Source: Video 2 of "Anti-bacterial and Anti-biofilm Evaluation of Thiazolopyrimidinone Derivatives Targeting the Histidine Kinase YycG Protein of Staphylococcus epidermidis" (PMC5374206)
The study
The authors made chemical derivatives of a lead compound (compound 5) designed against YycG, a bacterial histidine kinase, and test what they do to staphylococci, both free-living and in biofilms.

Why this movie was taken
It is one of five flow-channel movies, a DMSO control and four derivatives. By the listed order this file should be derivative H5-32; no label in the frames confirms this. S. epidermidis ATCC 35984, a biofilm-positive strain, was seeded into a BioFlux microfluidic channel and left 1 h at 37°C to attach. Fresh TSB medium with the derivative at 2 × MIC (twice the minimal inhibitory concentration) was then flowed through at 0.15 dyn/cm². Single bright-field view, no fluorescent marker, 10× magnification. Images were taken every 10 min for up to 16 h; the 97 frames fit this. No clock or scale bar is visible.

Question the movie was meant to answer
What happens over time to bacteria attached in the channel when medium containing the derivative flows over them?

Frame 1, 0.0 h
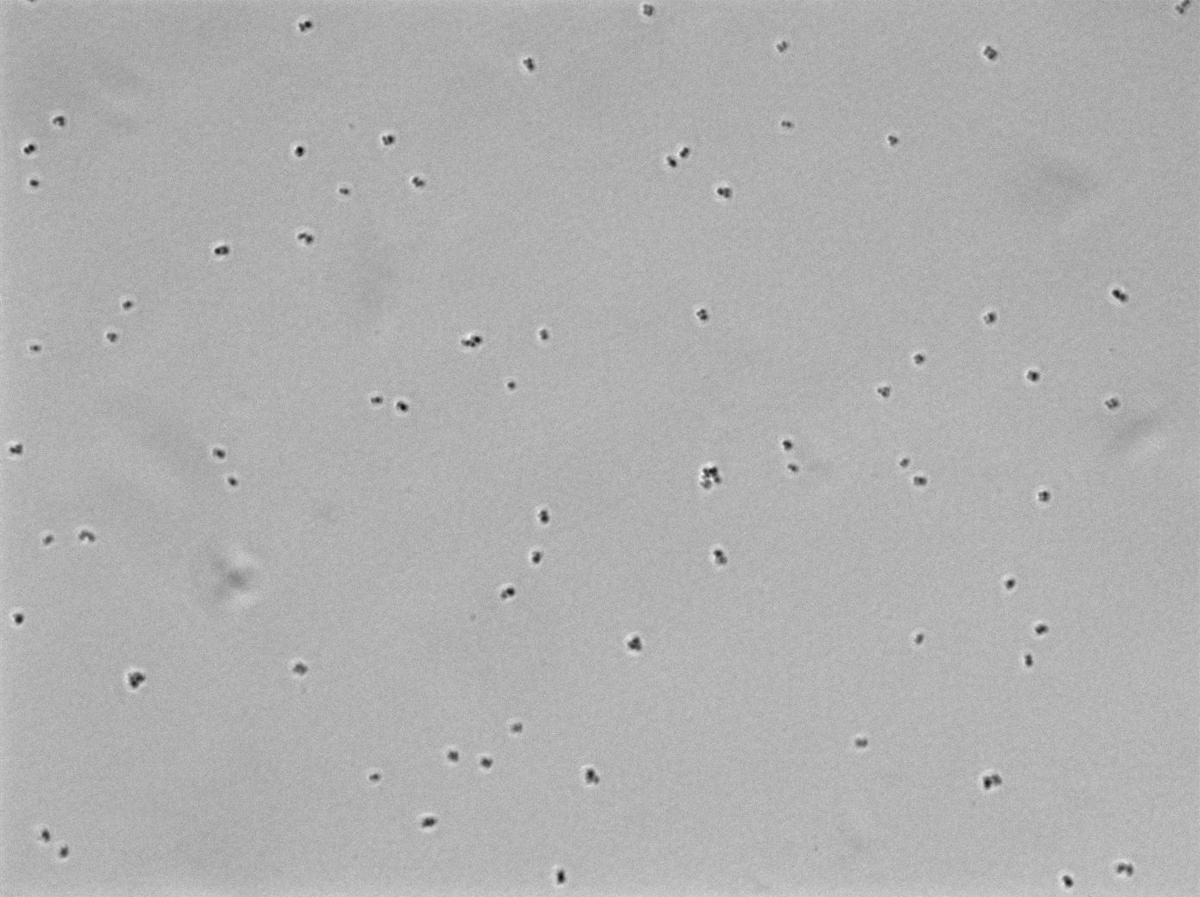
The system is a population of *Staphylococcus epidermidis* that has just colonised the floor of a flow channel, the founding step of a biofilm. These cocci have no flagella, so they build a community by sticking and dividing. Surface proteins such as the autolysin AtlE are known to help the first cells attach; the daughters then stay together, and this strain normally binds them into layered clusters with the polysaccharide PIA. Growth requires each cell to cut and rebuild its peptidoglycan wall continually. In staphylococci, the membrane kinase YycG (WalK) and its partner regulator YycF control the wall hydrolases that do this and are essential for viability. The derivative, supplied at twice its MIC, was designed to block YycG, so the experiment asks whether the founders can still grow, stay attached and build, or whether they stall, lyse or wash away.

At present the population is at the attachment stage, with no biofilm. Nearly seventy founders lie scattered over otherwise bare surface, mostly as pairs or groups of about three or four cocci, with one larger clump, as expected when daughters remain joined after division. The cells look dark and compact, so they seem intact, but bright-field contrast cannot show whether they are alive or already affected by the compound.

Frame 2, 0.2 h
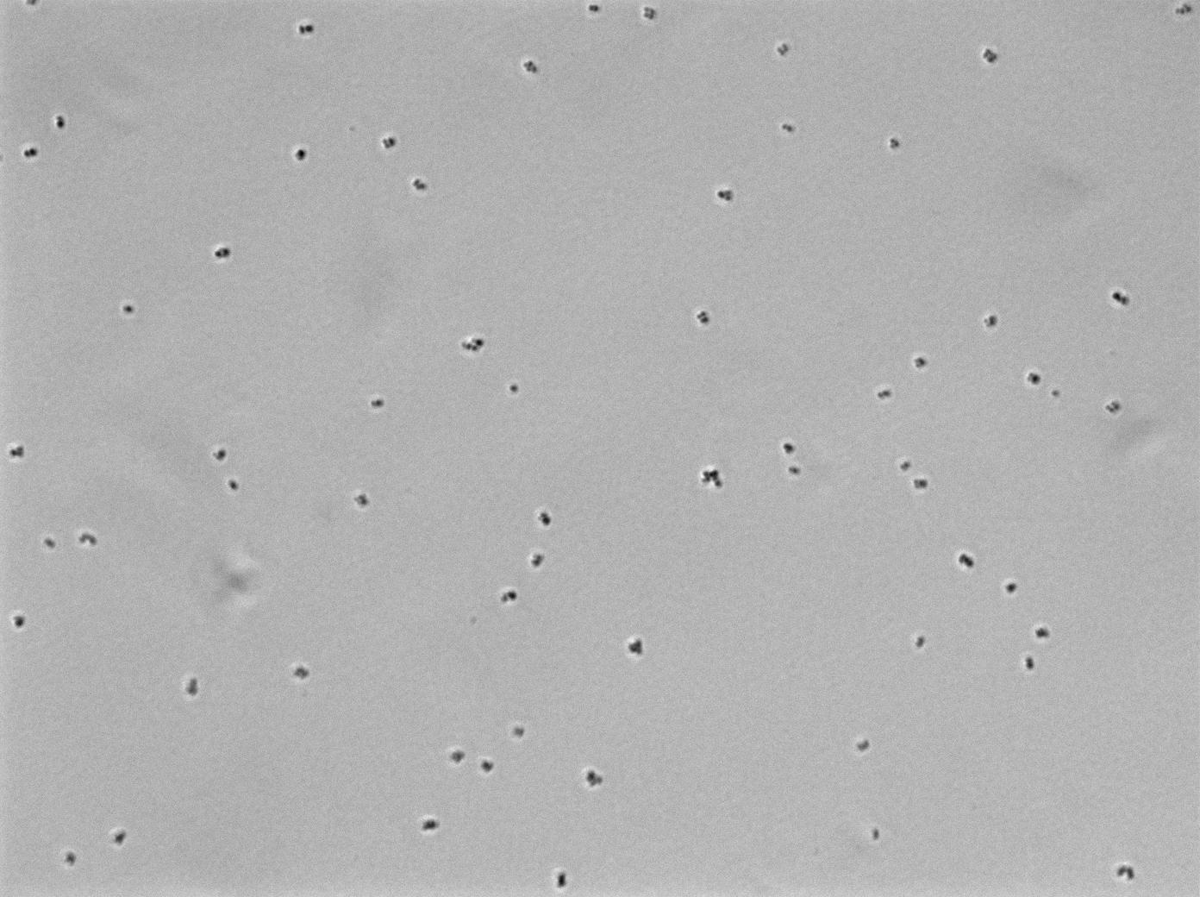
The founder population is being sorted by how firmly its cells hold on. Roughly fifteen pairs or small clusters have left their places, while about half as many have appeared on previously bare surface, so there is a modest net loss. Whole clusters, including some larger ones, have gone without visible debris or ghosts. This fits detachment or sliding under the new flow better than lysis, although flow could have carried fragments away. The newcomers are too far from the remaining founders to be their daughters, so they are probably cells that were displaced or drifted in from upstream and caught again.

Most founders have kept their positions relative to one another, suggesting that their surface bonds withstand this shear. They show no clear growth, but ten minutes is too short to expect a doubling and says little about YycG inhibition. Early washout of weakly held cells could happen without the drug.

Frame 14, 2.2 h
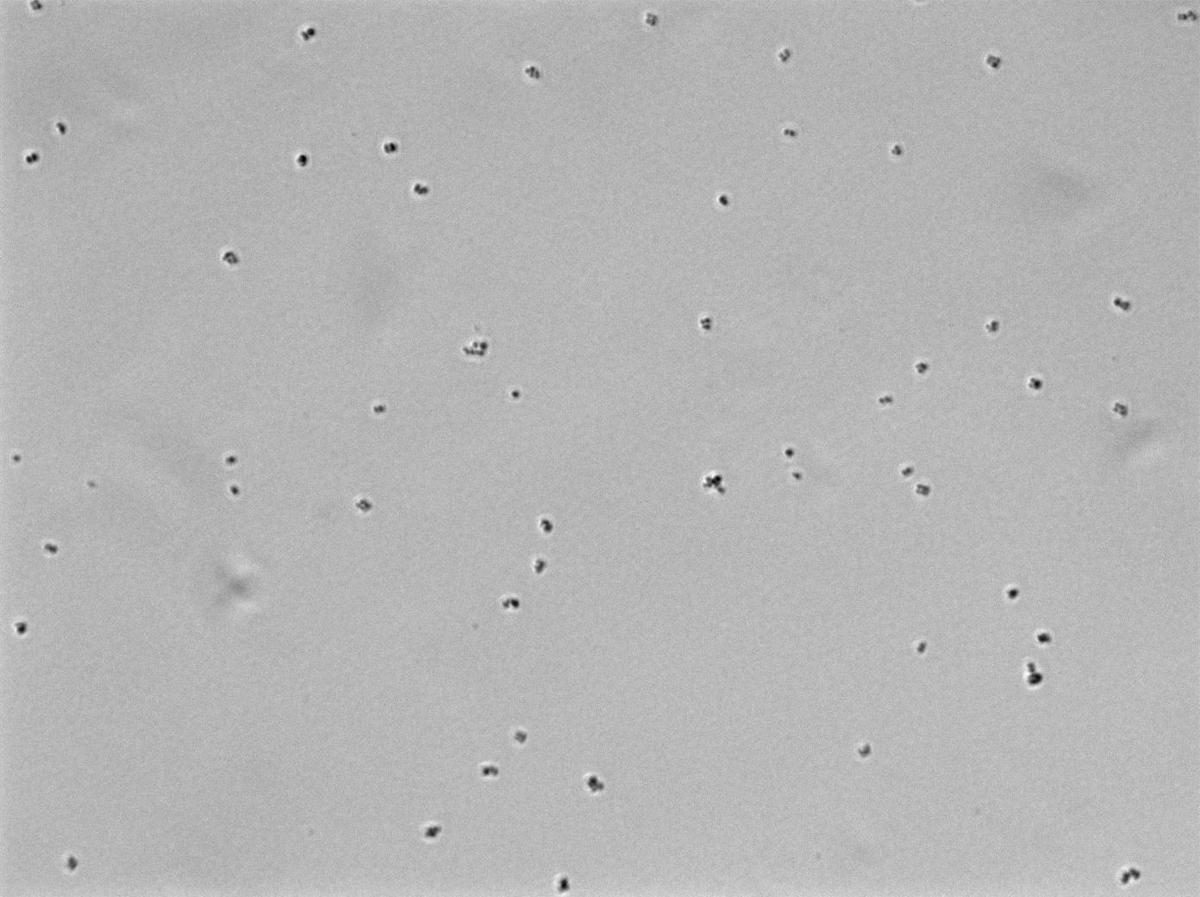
The attached population is not growing measurably: it holds on while slowly losing members. From 0.2 to 2.2 h it fell from about sixty pairs and clusters to about fifty, and most survivors kept their positions with about the same number of cocci. Lag alone is becoming a less likely explanation, because in the DMSO movie the cells that hold on have already built clusters of a dozen or more cocci by now. Stalled growth fits inhibition by the derivative, but this view cannot show whether YycG is the target or whether the cells are alive.

Washout itself is not specific to the compound, since many scattered founders also leave in the DMSO movie over these two hours. Here, losses came piecemeal. Several whole clusters left, while others shed only some of their cells; one group split into two spaced cocci before one disappeared. Probably links between daughters gave way under flow, though lysis of the missing cells cannot be excluded. Recapture was sometimes brief: one cluster slid against a neighbour, stayed there about an hour and was gone by 1.5 h. Another body, larger than its new neighbour, lodged beside an established group at 1.3 h and stayed. This gain is recruitment, not division, and there is still no biofilm.

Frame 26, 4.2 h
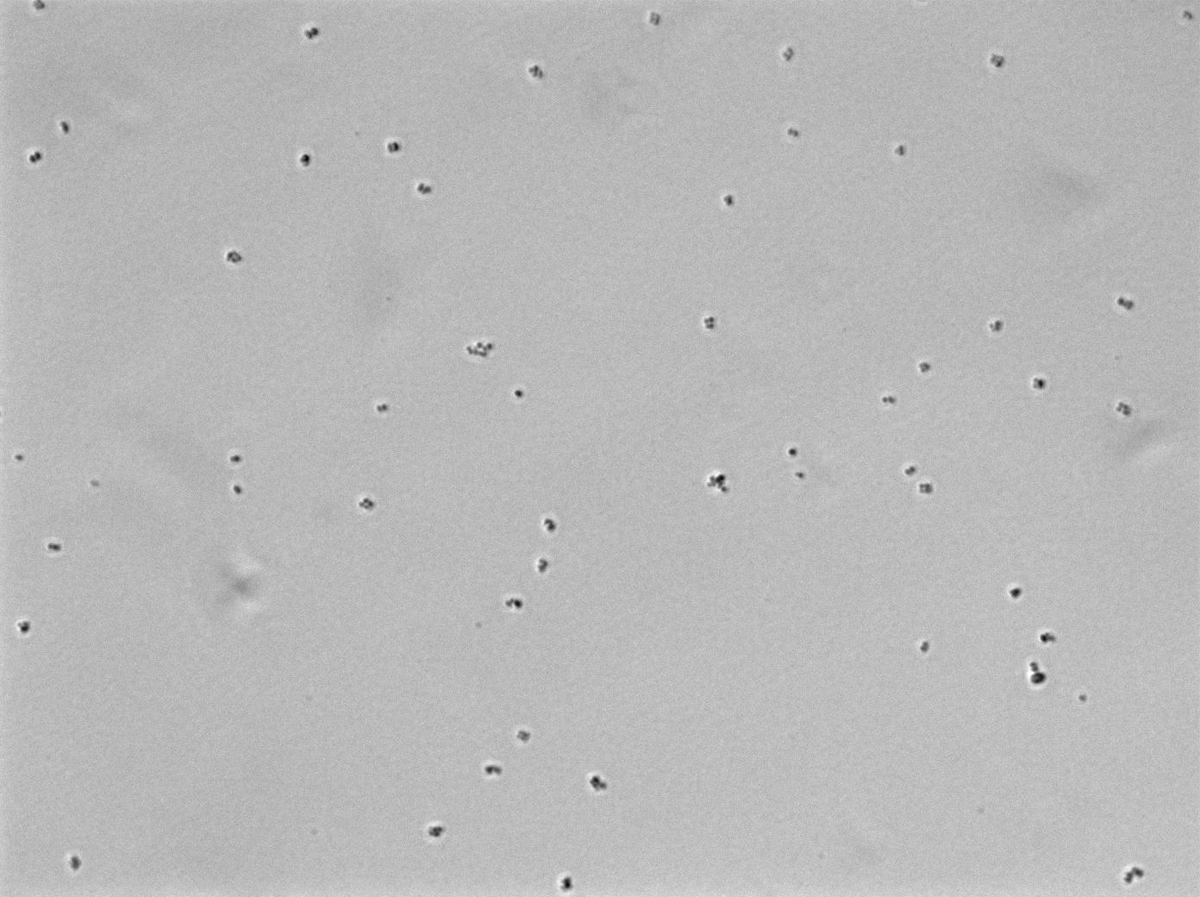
The attached population has settled into near-complete arrest: it is neither growing nor, any longer, thinning much. Of roughly fifty pairs and clusters, almost all kept their places with no measurable gain in cocci. One whole cluster left within the first 20 minutes, and another near the edge lost part of its cells around then. Losses then nearly stopped, suggesting that the weakly held cells are mostly gone and the remainder are bonded firmly enough for this shear. A faint, coccus-sized particle lodged on bare surface by 2.8 h and stayed, while a cluster seen at 3.8 h was gone by 4.2 h. Both look like capture from the flow, not division.

After four hours in fresh medium, lag is a poor explanation. The outlines stay intact and contrast has fallen by only about a tenth, so there is no sign of widespread lysis. In *S. aureus*, starving cells of YycG/YycF kills almost all of them while scanning electron microscopy shows no gross change in outer shape [PMC3046168], so these cells could be stalled or dead but intact; bright-field cannot tell which.

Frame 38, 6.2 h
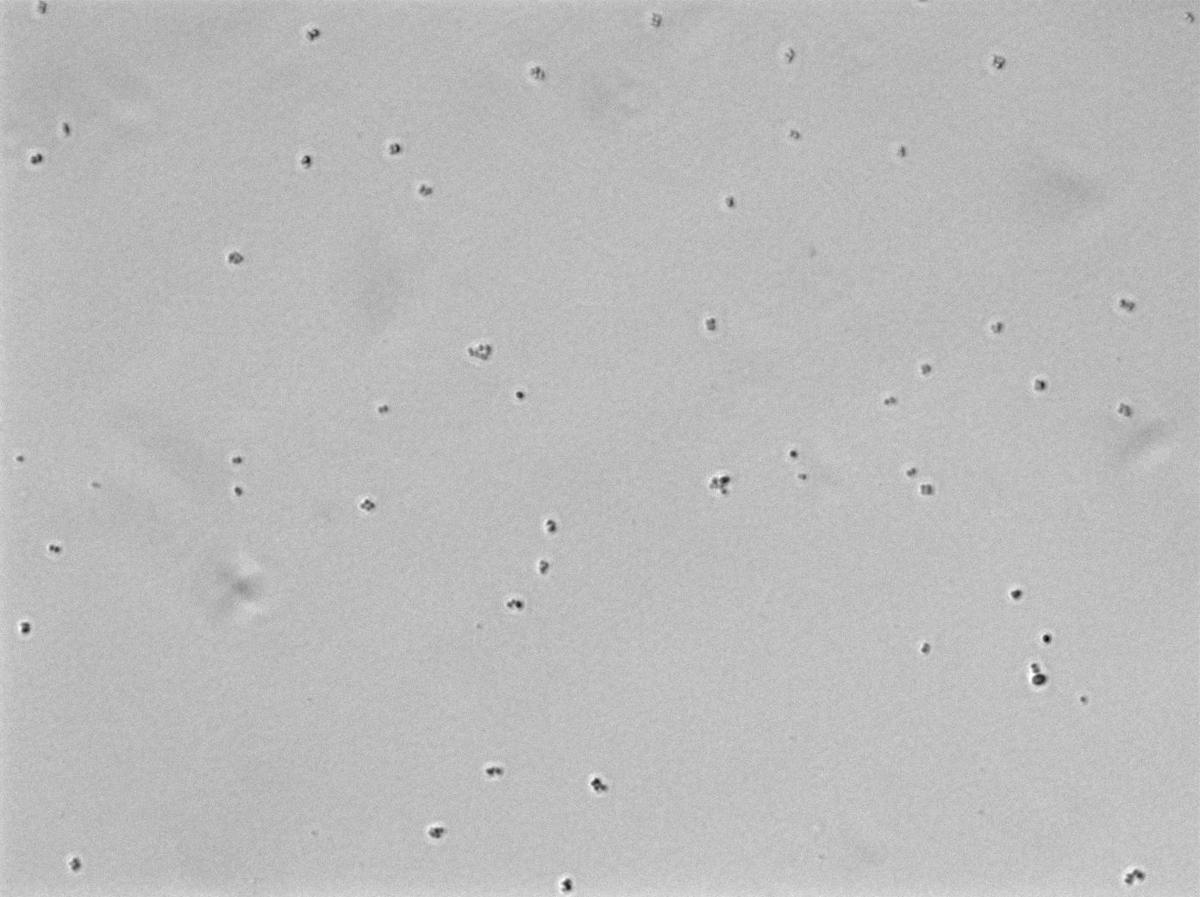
The arrested population remains anchored, and it still builds no biofilm after six hours in rich medium. Of just over fifty pairs and clusters, nearly all keep their place and approximate number of cocci. Two late losses show that slow attrition continues. Between 4.8 and 5.2 h a small cluster shrank to one compact body, its partners gone but its anchor intact, and between 5.8 and 6.2 h a whole cluster disappeared. Detachment probably explains both, though lysis between frames remains possible. A dark, cluster-sized body touched down at 5.3 h and had left ten minutes later, and a few fainter particles stayed just as briefly, so the surface gained no lasting recruits.

The population is also paling. About nine in ten long-lived clusters have lost contrast since 4.2 h, typically by about an eighth, while a few are unchanged. Their outlines persist, which could mean that cells are leaking contents and losing density inside intact walls, as dying cells can. A fixed out-of-focus blemish changed much less, so fading of the image as a whole explains little of this, but a small focus drift could contribute. It is only a hint of damage and says nothing directly about YycG.

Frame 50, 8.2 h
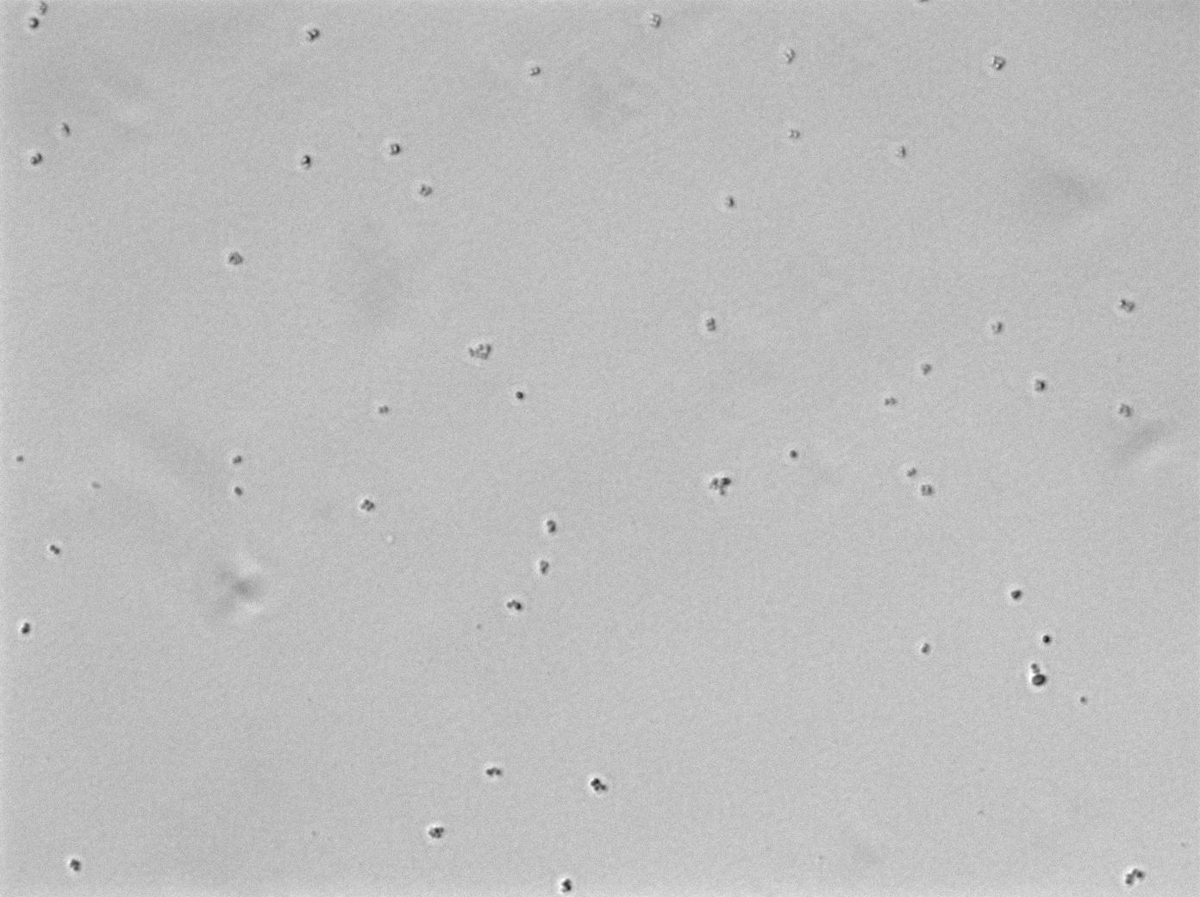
The arrested population may be slowly deteriorating in place: nearly all of the roughly fifty pairs and clusters have paled further since 6.2 h while keeping their outlines and anchors. The paling is gradual and differs only in degree, from almost nothing to about a fifth of a cluster's contrast. A change shared by so many cells could come from damage common to the whole population or from slow focus drift. A fixed blemish has faded too, by less than the cells, so imaging probably accounts for part of it. The remainder may be cytoplasm lost through damaged membranes or walls, leaving envelopes still stuck to the surface; adhesion needs no live cell once the bonds have formed.

Attrition also continues. One cluster was lost by 6.5 h, and another lost part of its cells around 7.2 to 7.5 h. A small pale group slid slightly early on, held, then vanished between 7.8 and 8.2 h, suggesting a weakening bond, though lysis remains possible. A compact group lodged beside an existing cluster by 7.8 h; its sudden arrival means capture. No cluster has visibly grown after eight hours.

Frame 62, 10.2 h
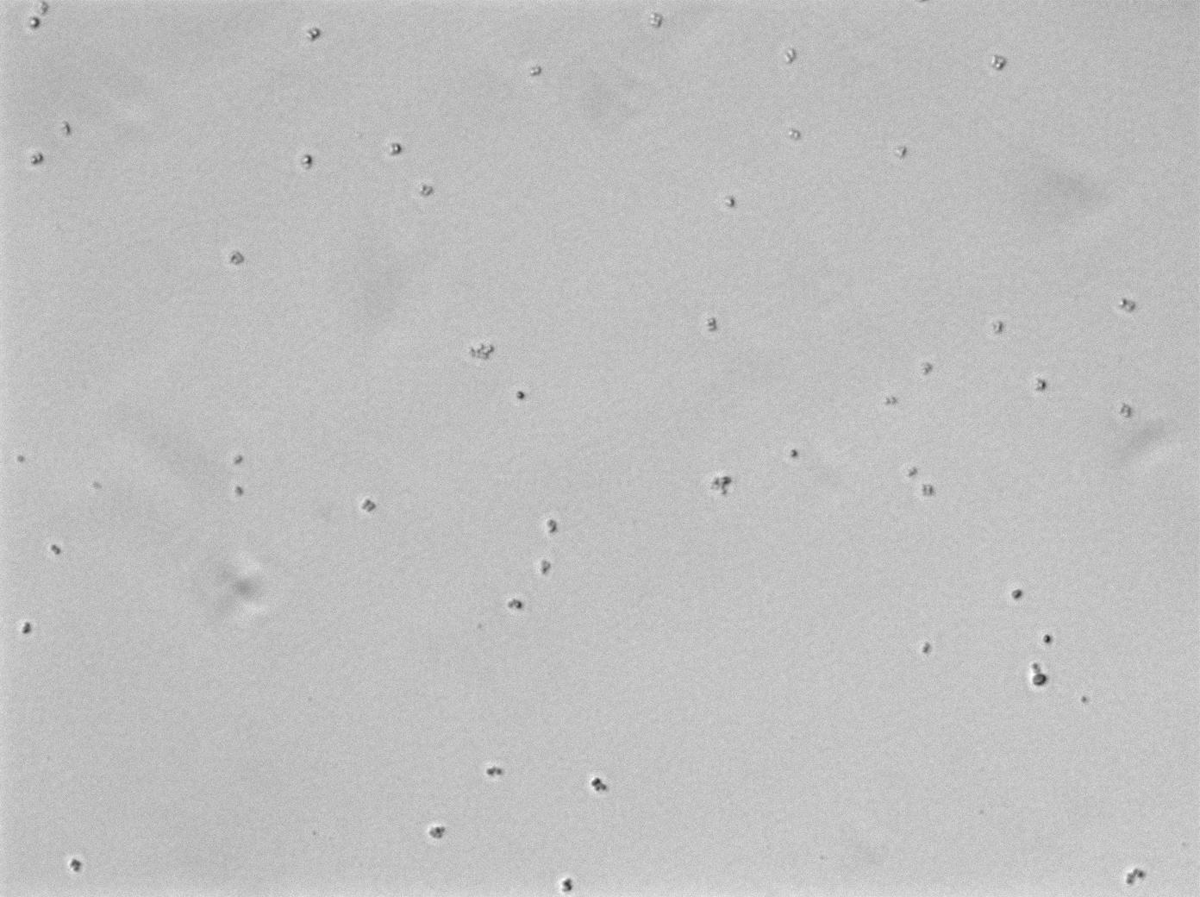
The attached population stays arrested, with attrition now almost stopped. Of about fifty pairs and clusters, the only clear loss is one small, already pale pair, which held its place until 9.2 h and was gone by 9.5 h. The pair was still distinct when last seen, so it probably detached suddenly rather than dissolving gradually, although rupture between frames remains possible. The rest resist this weak shear, and no new cells lodged durably.

Several clusters have paled slightly more, some cocci now showing lighter centres inside darker rims, while neighbours stay dark. This fits slow loss of cell contents within walls that still hold their shape, but a small focus change could produce lighter centres too, so the evidence for leakage is only modest.

No cluster has gained cocci after ten hours in rich medium, so no surviving or resistant founder has visibly resumed growth here. That points to lasting inhibition or death, but cannot separate the two or identify YycG as the cause.

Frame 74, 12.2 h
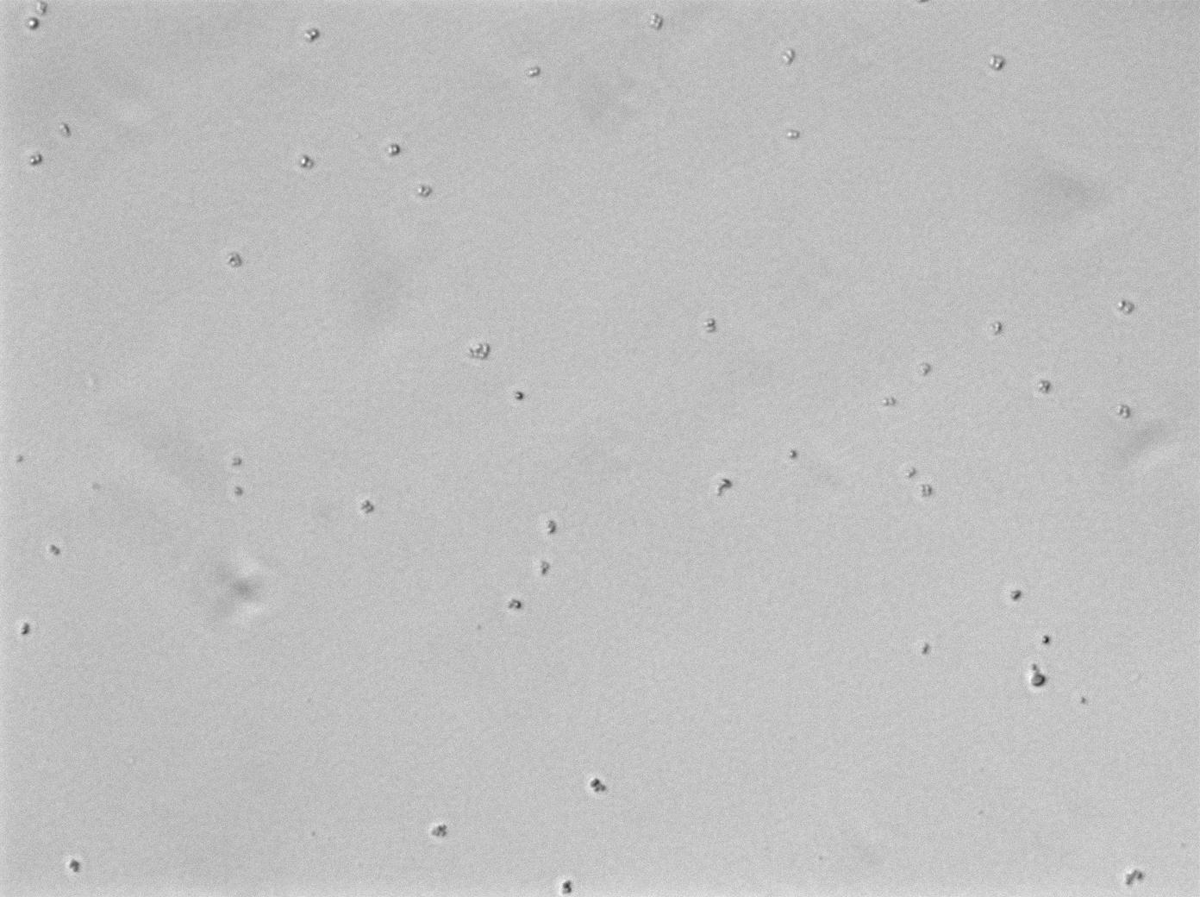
The arrested population is losing its grip again, so the near-stop in attrition I described at 10.2 h was only a lull. Of just under fifty pairs and clusters, three have gone: one left by 11.2 h, and two others were still distinct at 11.8 h but absent by 12.2 h, one of them having slid just before it left. The large central cluster kept its anchor but shed several cocci by 11.8 h, and two other clusters slid slightly late in the interval. The sudden exits and slides favour detachment over gradual dissolution, though rupture remains possible. Their bunching in the last 40 minutes suggests a brief flow disturbance acting on weakened bonds, but that is a guess.

Replacement fails too: two compact, dark groups touched down, one beside an anchored cluster at 11.5 h and one on bare surface at 11.7 h, and each was gone ten minutes later.

More cocci now show lighter centres within persistent rims. That look is no specific sign of leakage, because many isolated cocci between the growing towers of the DMSO movie have it at this time, so focus can produce it in untreated cells. No survivor has visibly gained cells, whereas the DMSO biofilm already covers about three quarters of its field.

